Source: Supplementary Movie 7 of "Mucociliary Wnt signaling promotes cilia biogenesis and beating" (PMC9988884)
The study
The authors use Xenopus tropicalis (frog) embryos, whose skin carries multiciliated cells with beating motile cilia, and test what Wnt pathway components do in these cilia. Embryos placed on agarose can glide by ciliary beating, so the distance an embryo travels is used as a read-out of ciliary function.

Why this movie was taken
It belongs to a set of tracking movies comparing control and morpholino-injected embryos, with or without the phosphatase inhibitor okadaic acid. Here the embryos were injected with a morpholino against lrp6, a Wnt co-receptor (label: lrp6 Mo), and treated with DMSO, the solvent control. Ten embryos, anaesthetised with tricaine, lie on a 1% agarose gel. Single greyscale view, no fluorescence. The coloured dots and lines are manual tracking traces, added afterwards, one per embryo; some colours are used twice. One image per second, 20 images; the printed clock runs from 00:00 to 00:19. Embryos are probably about stage 32. No scale bar.

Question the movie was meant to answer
How far, if at all, does each lrp6 morpholino-injected, DMSO-treated embryo move over the recording?

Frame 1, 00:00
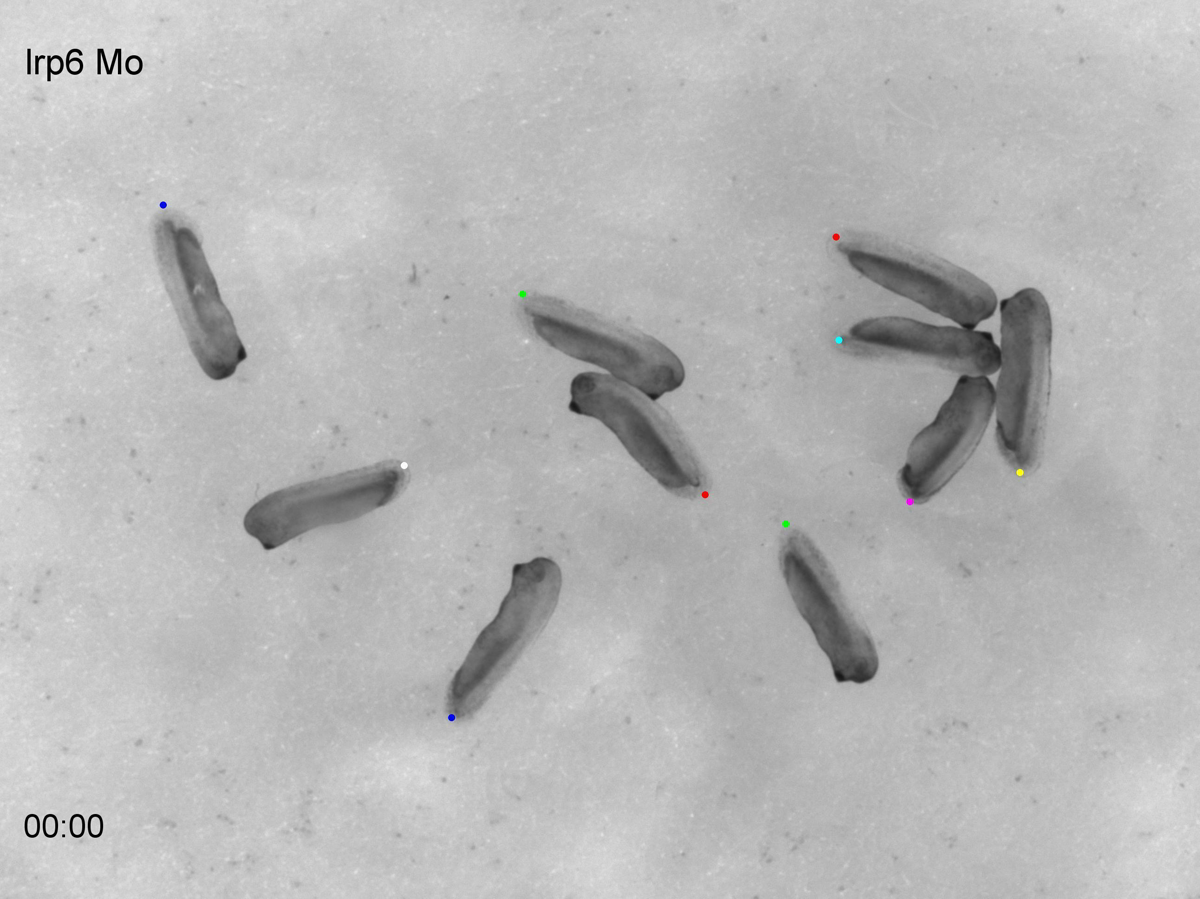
These ten frog embryos carry their own motor: multiciliated cells scattered through the skin, each with many motile cilia. In normal *Xenopus* tailbud embryos, these cells are aligned along the body axes, and their coordinated beating drives fluid tailward over the skin, so an embryo lying on agarose glides head-first. Tricaine blocks the voltage-gated sodium channels needed for nerve and muscle excitation, which suppresses swimming and twitching without directly stopping the dynein-driven cilia. Displacement should therefore report mainly ciliary thrust.

The morpholino lowers Lrp6, which works with Frizzled to receive Wnt signals. With only DMSO added, this group shows the knockdown's baseline for comparison with okadaic acid, which probably tests whether excess phosphatase activity underlies any ciliary defect.

The embryos lie on their sides, with the dark, mucus-secreting cement gland marking the ventral head and a translucent fin surrounding the tail, where each tracking dot sits. Head, trunk and tail are present in all ten, so the knockdown has not abolished axial patterning, although one embryo in the group of four looks shorter. Three heads in that group lie against or close to a fourth embryo, and another pair touches; contact could impede gliding independently of cilia. Cilia are not resolved, and one frame cannot reveal movement.

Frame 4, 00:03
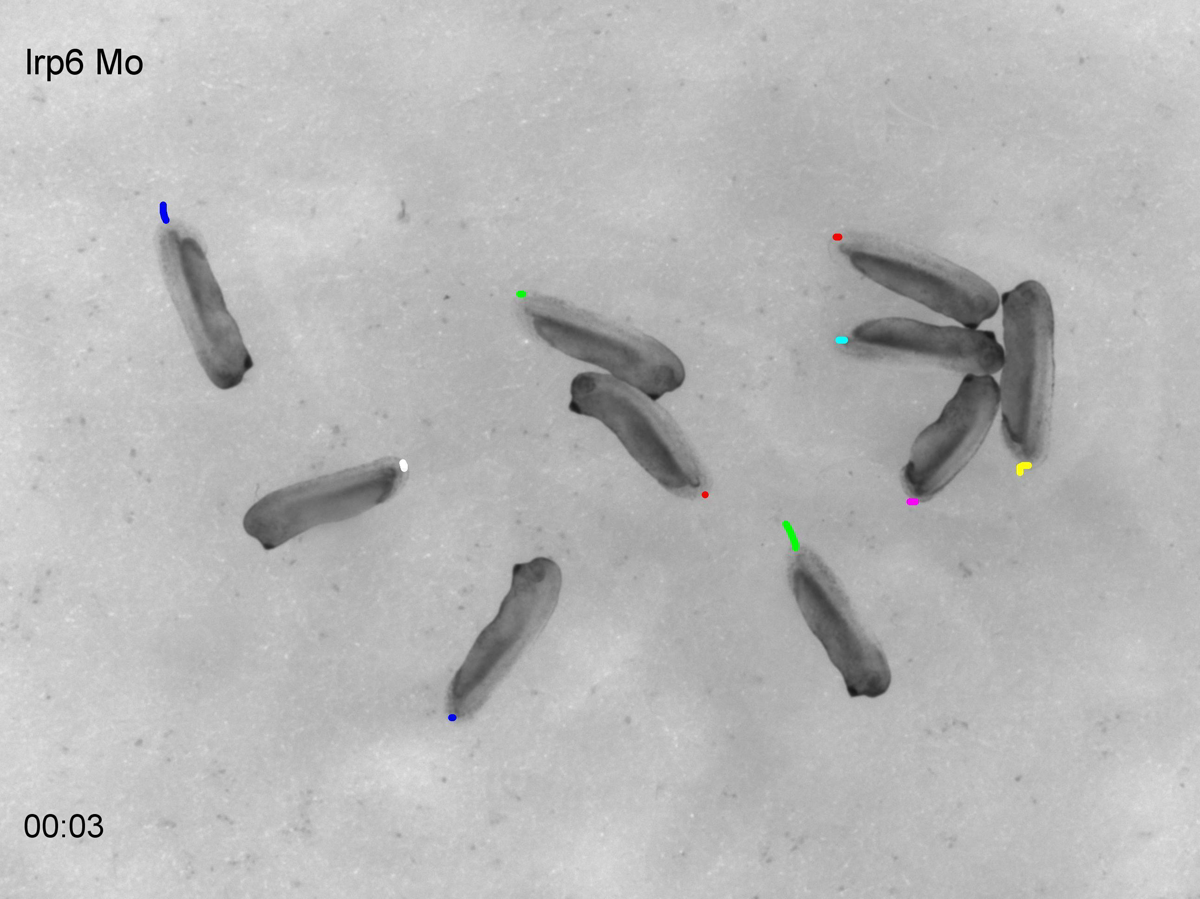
Some lrp6-depleted embryos still produce enough net ciliary force to glide, but the group is very uneven. The lone embryo nearest the group of four advances head-first by about 11% of its length, at an even pace for two seconds, then almost stops. The isolated far-side embryo glides more steadily, at about 2% per second. Neither body bends, so muscle-driven swimming is unlikely. In the group of four, the long embryo inches about 4% along its own axis in nearly the opposite direction. Such self-aligned motion favours polarised beating over a shared current, although a drifting particle shows that the liquid is moving too.

Another isolated embryo does not advance but pivots: its cement gland stays fixed while its tail swings dorsally by about 2% of body length. The gland's sticky mucus has probably tethered the head, so weak ciliary thrust, or the passing current, can only rotate the body. The last isolated embryo is motionless without any neighbour, so contact cannot explain its failure to move; weak thrust or adhesion could. The touching pair is also nearly still. Uneven morpholino dose could produce this spread; without the controls, these distances do not yet establish a defect.

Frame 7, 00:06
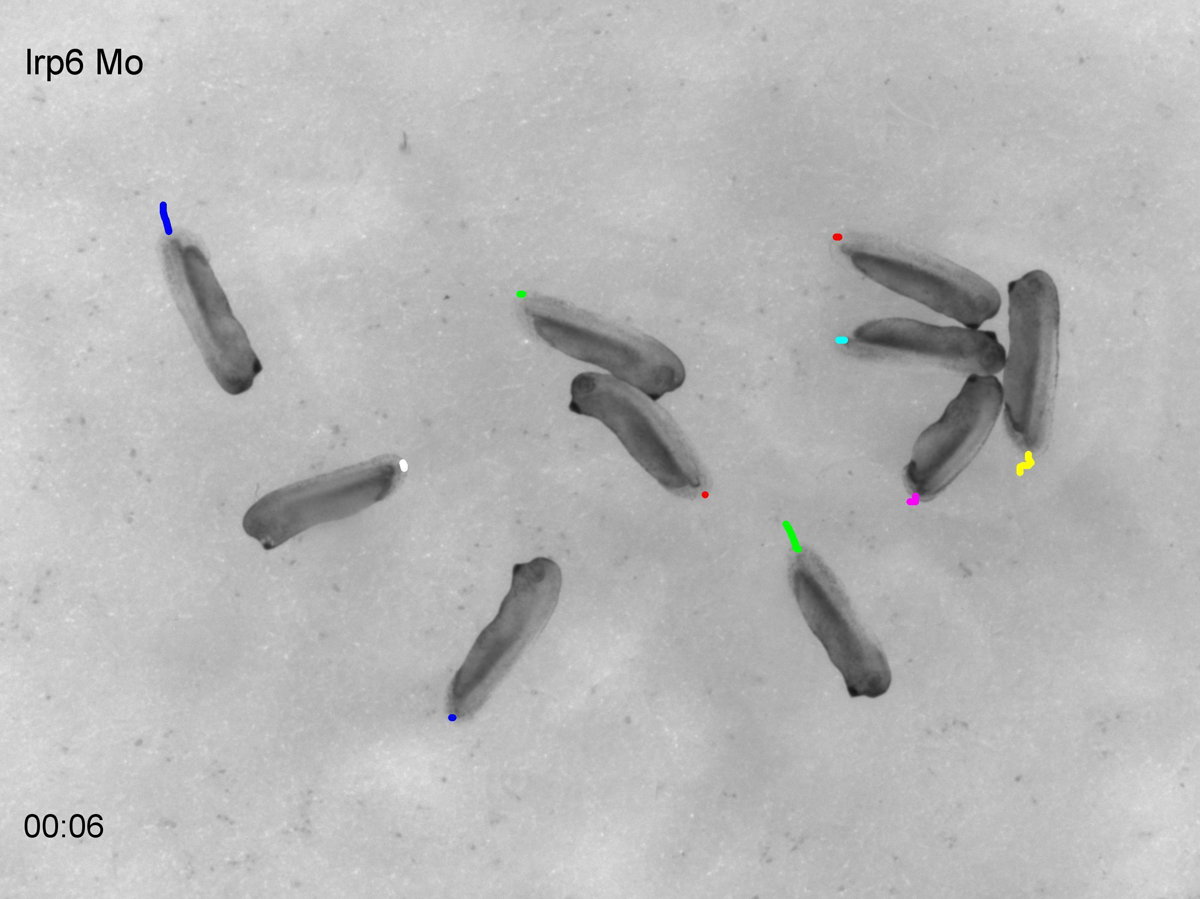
Ciliary propulsion now appears weak or intermittent in most of these lrp6-depleted embryos. The lone embryo that had advanced furthest nearly stops, although no neighbour is in its way. At this scale water drag quickly stops coasting, so its halt suggests that thrust no longer overcomes drag or adhesion to the agarose; its early movement could also have been partly left over from handling.

Two embryos keep creeping head-first by about one-twentieth of a body length: the isolated one on the far side, which also begins to curve, turning about 3 degrees toward its ventral side, and the long one in the group of four. The long embryo slides past the heads against its flank, so contact does not necessarily prevent gliding. Its shorter neighbour shifts only slightly, perhaps nudged. The embryo held at its cement gland rotates a further degree or so, its tail still swinging dorsally, so some force keeps acting on a body that cannot advance. A suspended particle drifts over a third of a body length, against the far-side embryo's direction, while most embryos stay put. A shared current therefore cannot explain both gliders, leaving polarised ciliary beating as the likelier motor.

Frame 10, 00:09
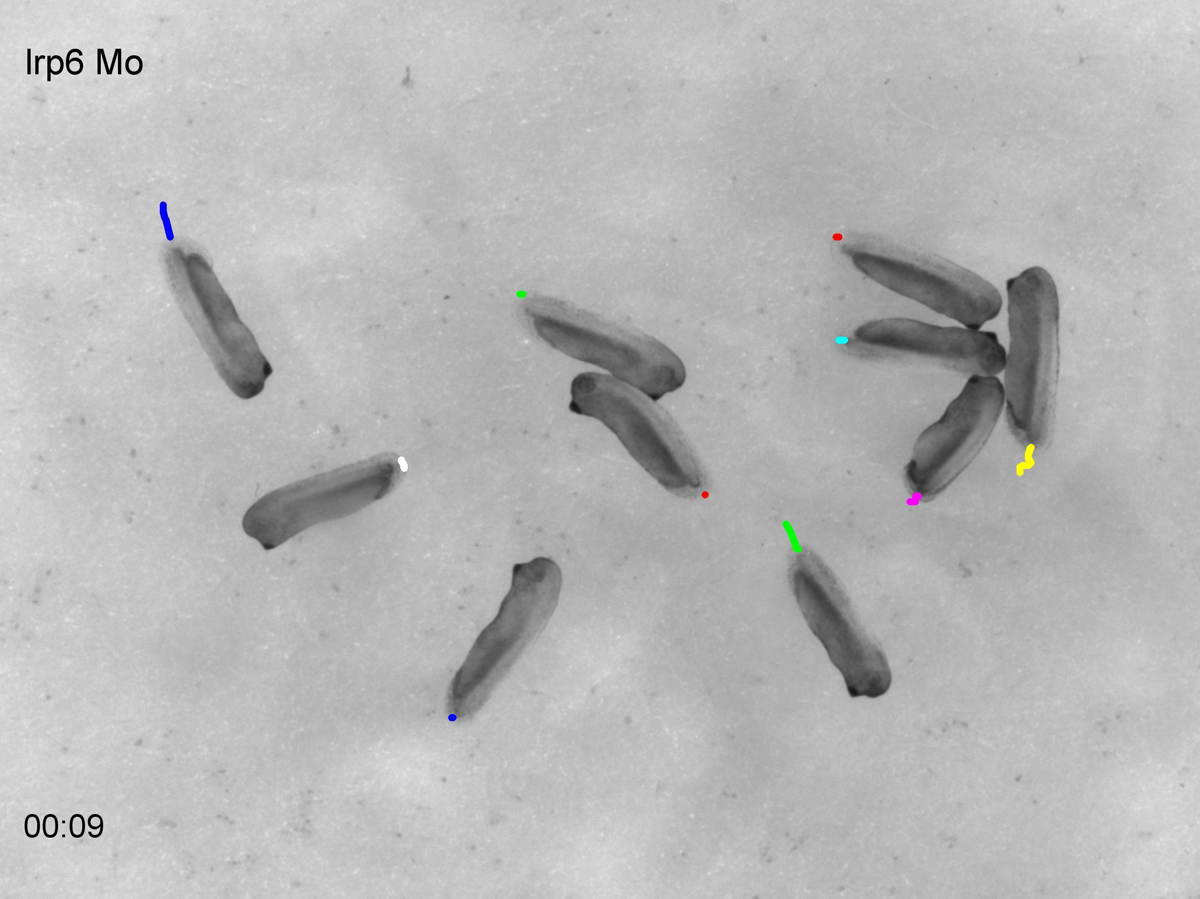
Net ciliary thrust in the far-side embryo keeps turning it as well as carrying it forward. It advances at a steady 1.6–1.8% of body length per second, and its head travels further than its tail (about 7% against 5%), so the body swings roughly four degrees toward its ventral, cement-gland side with no visible bend. A rigid turn like this needs unequal forces along the body: patchy or poorly aligned ciliary drive could supply them, as could greater friction along one side or at the tail. The even pace speaks against repeated catching on the agarose. The suspended particle is still drifting roughly opposite to its advance, so simple carriage by that flow is unlikely.

The long embryo in the group of four slows to about 2% head-first over the three seconds, and its short neighbour hardly shifts. The embryo held at its cement gland pivots more slowly, by just under a degree. The lone embryo that moved furthest early on shows no restart, so a lasting stall, or an early push from handling, now fits better than intermittent beating. The rest are essentially still.

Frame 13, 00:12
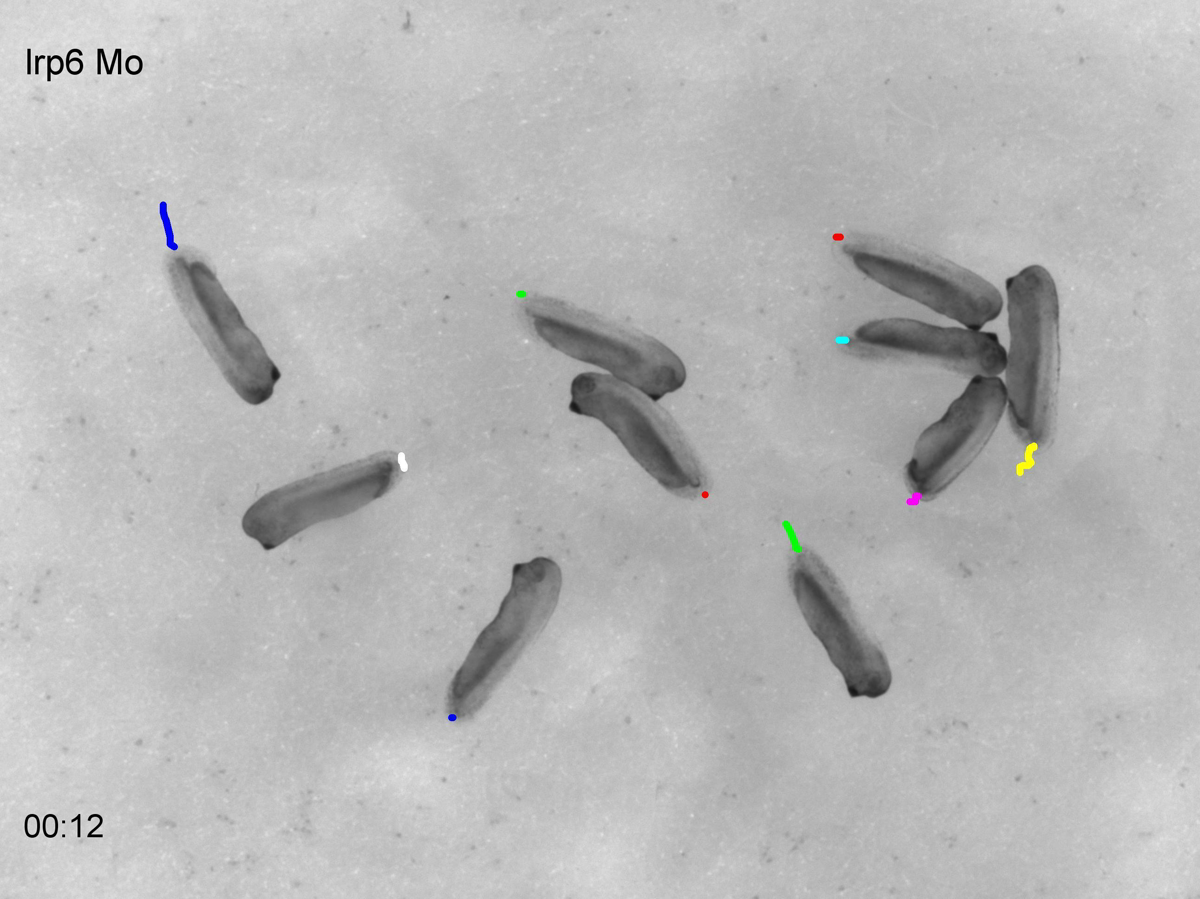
One lrp6-depleted embryo, the isolated one on the far side, still generates the only substantial forward thrust. It glides head-first by about another 5% of its length, bringing its total to roughly a fifth of a body length, and quickens slightly in the last second. Its head keeps swinging toward the cement-gland side, by another two to three degrees without bending. Tail and head both move on throughout, so a tail lastingly stuck to the agarose does not fit. Uneven drive along the skin, from patchy or misaligned multiciliated cells, or uneven friction is a likelier cause of this smooth, curving path.

The long embryo in the group of four slows to about 1%, with the two neighbours lying head-on to its flank moving even less; the short one stirs by about 1%, mostly in the last second. The embryo held at its cement gland continues its slow pivot. The lone early mover remains stalled, and the other embryos hardly move. Cilia may still beat in these animals, but any net thrust is too weak or poorly coordinated to overcome drag, contact or adhesion.

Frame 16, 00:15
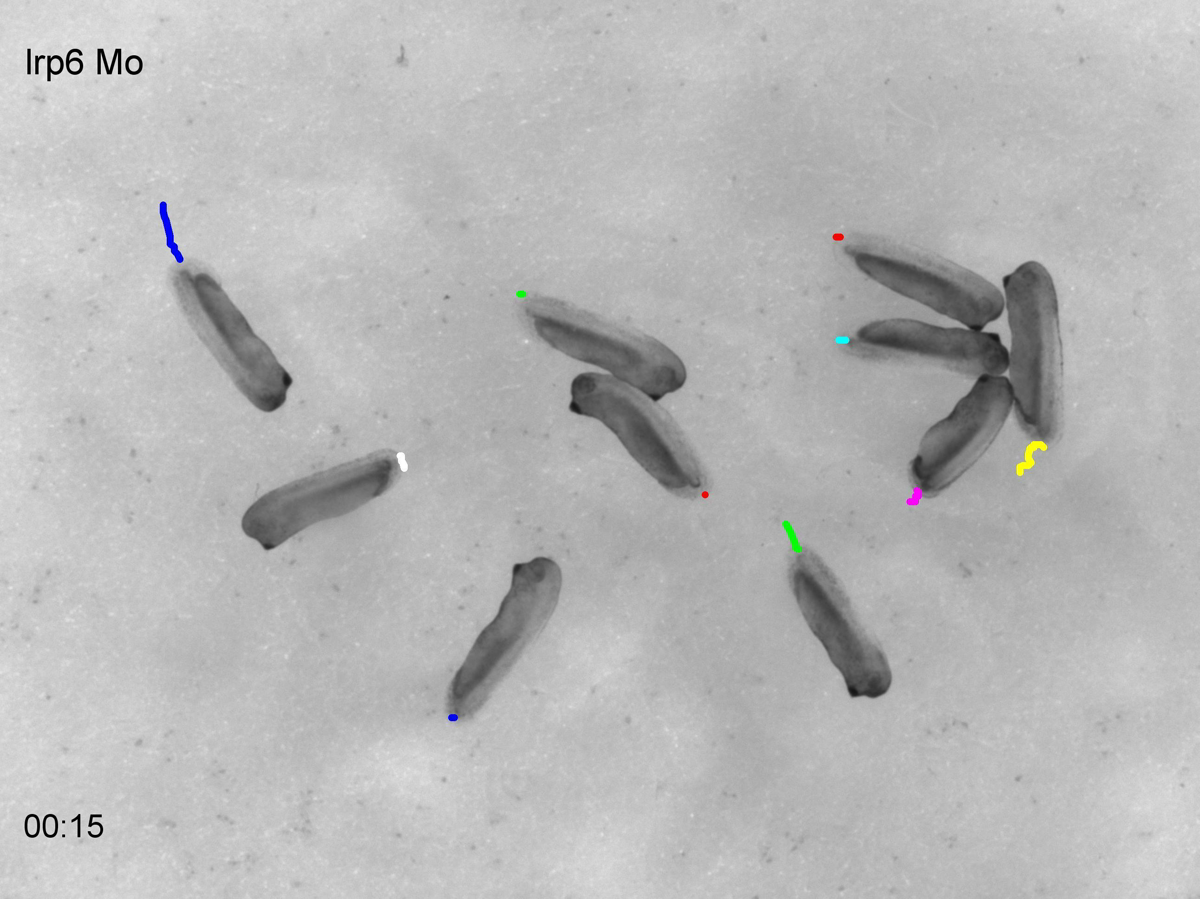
Two lrp6-depleted embryos still develop useful net thrust, and both turn as they glide. The far-side embryo is at its fastest since the start, covering another 7% of its length and bringing its total to somewhat over a quarter, so it has not progressively lost drive. Its head again swings ventrally, by about 4 degrees with no visible bend; with nothing touching it, unequal ciliary force or friction along the skin is the likeliest cause. The suspended particle reverses for about two seconds and now drifts the same way as this embryo, so the liquid may briefly help it. The tail of the embryo held at its cement gland does not reverse with the particle, which favours its own cilia as the force behind that pivot.

The long embryo in the group of four resumes, creeping forward by about 2% and rotating some 4 degrees as its tail swings outward and its head ventrally. The short neighbour moves about 4%, as much sideways as head-first, against its tail half, where a push would produce this turn. The short embryo may therefore contribute weak ciliary thrust of its own, although being drawn along by contact remains possible. The other two begin to creep head-first by about 1%.

The lone early mover stays stalled, so the knockdown group remains sharply uneven.

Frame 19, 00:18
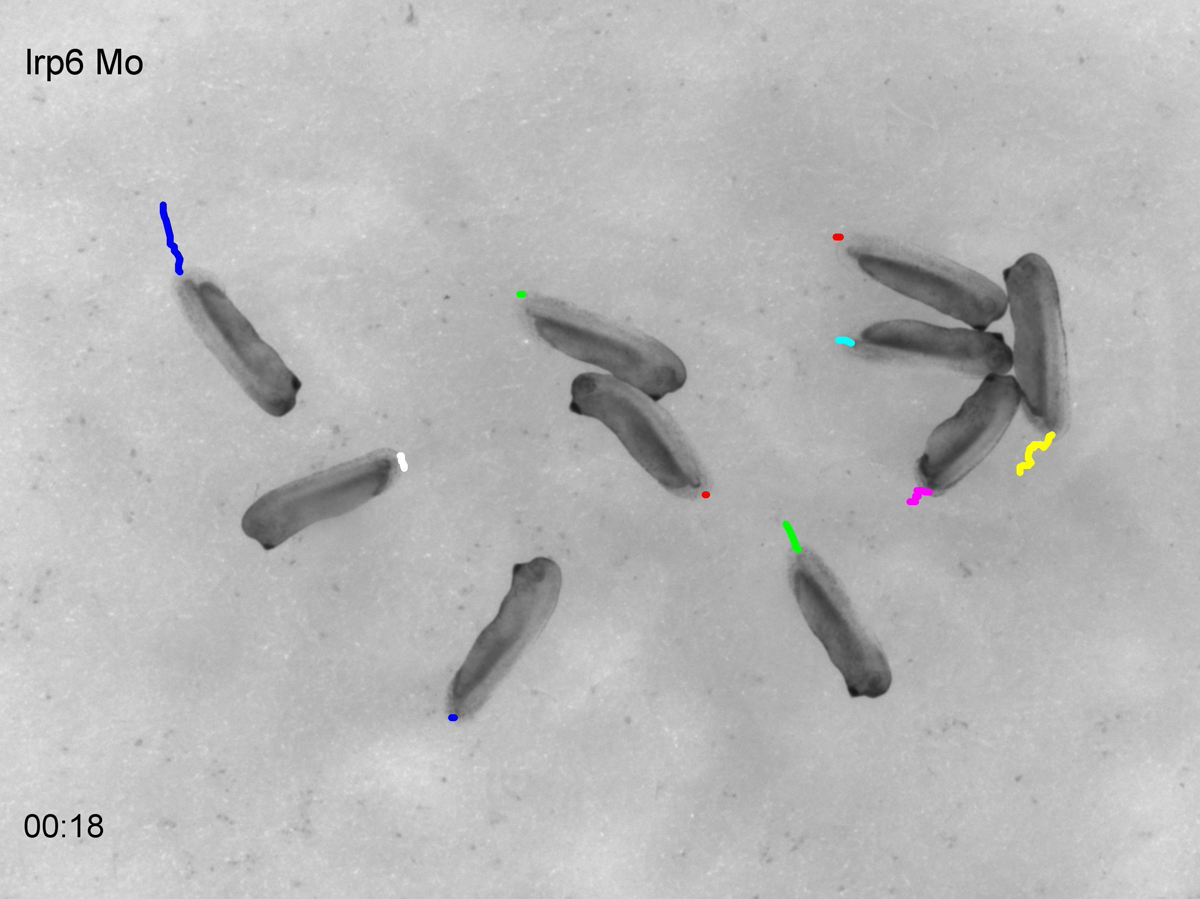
The embryos in the group of four shift together and gather pace, so some that looked inert may be generating weak ciliary thrust that is normally held back by contact. The two that lie head-on to the long embryo's flank creep head-first by about 2–3% of their length, the short one moves sideways as well as forward by about 5% in all, and the long embryo's tail half swings outward while it slides on by some 4–5%. The lone early mover, the motionless isolated embryo and the touching pair stay put, so this is not a stage shift. Joint pushing explains it best, but the long glider could be dragging its neighbours through mucus or close contact. One tail mark lags its moving embryo, so that trace understates its displacement.

The far-side embryo gains another 5%, about a third of a body length in total, and again turns ventrally by about 3 degrees without bending, but it slows over these three seconds. This repeated bias suggests persistently uneven drive or friction. The embryo held at its cement gland has almost stopped pivoting, as if its tether or a balance of forces now holds it.

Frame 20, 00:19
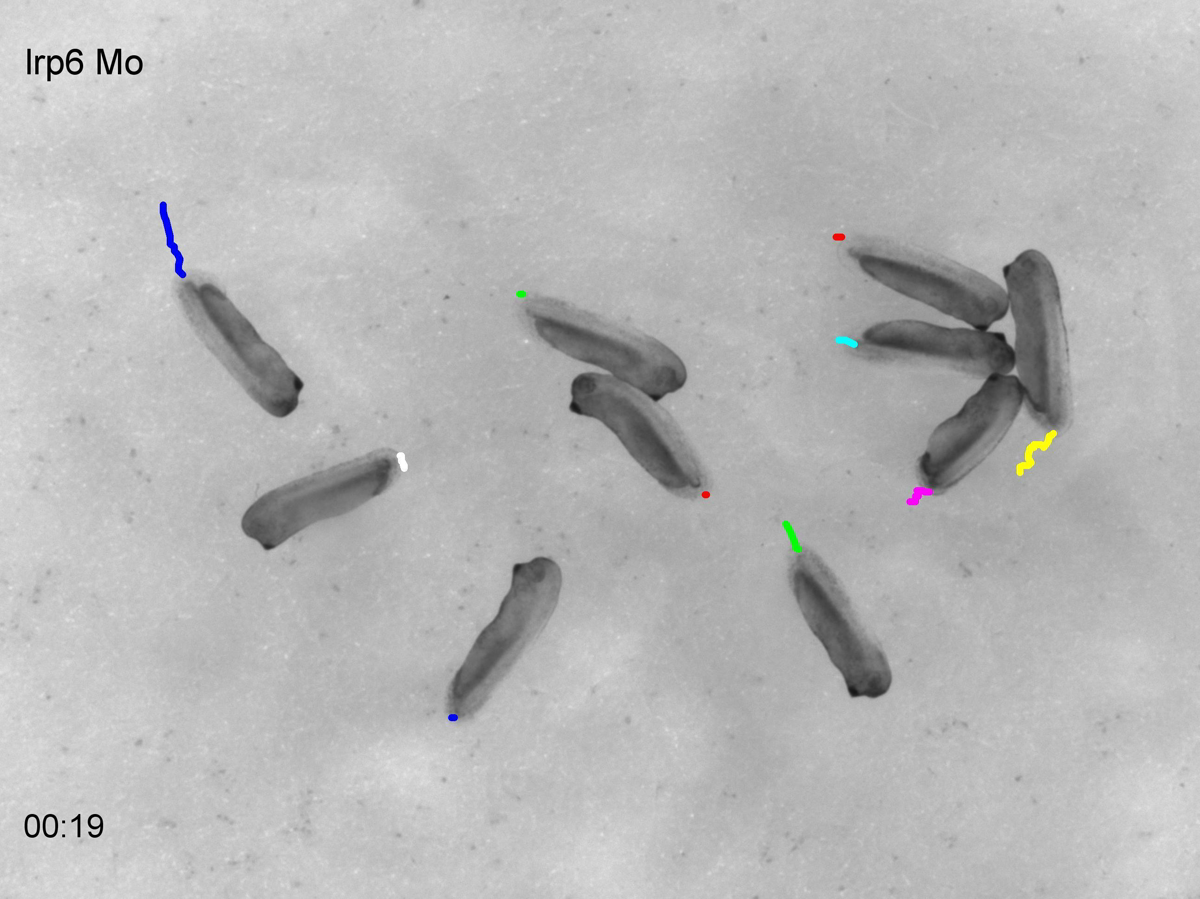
The same minority of lrp6-depleted embryos are still moving at the end. The far-side embryo slips only about another 1% head-first, its slowest second; its body has moved about 35% of its length in all. In the group of four, the long embryo also slides forward about 2% while its tail edges outward. The other three advance with it by about 1–1.5% each, still gathering pace, which fits joint pushing or dragging.

Over 19 seconds, the long embryo's tail shifts by nearly 30% of its length, but its body advances only about 21% along its own axis; the rest is sideways swinging, so not all of it is ciliary propulsion. The lone early mover ends at about 11%, gained almost entirely at the start; its tail mark overstates this. The embryo held at its cement gland has turned between five and six degrees about that point, its tail shifting about 9% without the head advancing. The last isolated embryo and the touching pair stay within about 1%.

Lrp6 depletion therefore leaves some embryos able to glide, probably through residual polarised beating, while most generate little effective thrust. Whether that reflects fewer cilia, slower beating, poor alignment or adhesion cannot be read here, and a defect needs the control and okadaic acid groups.

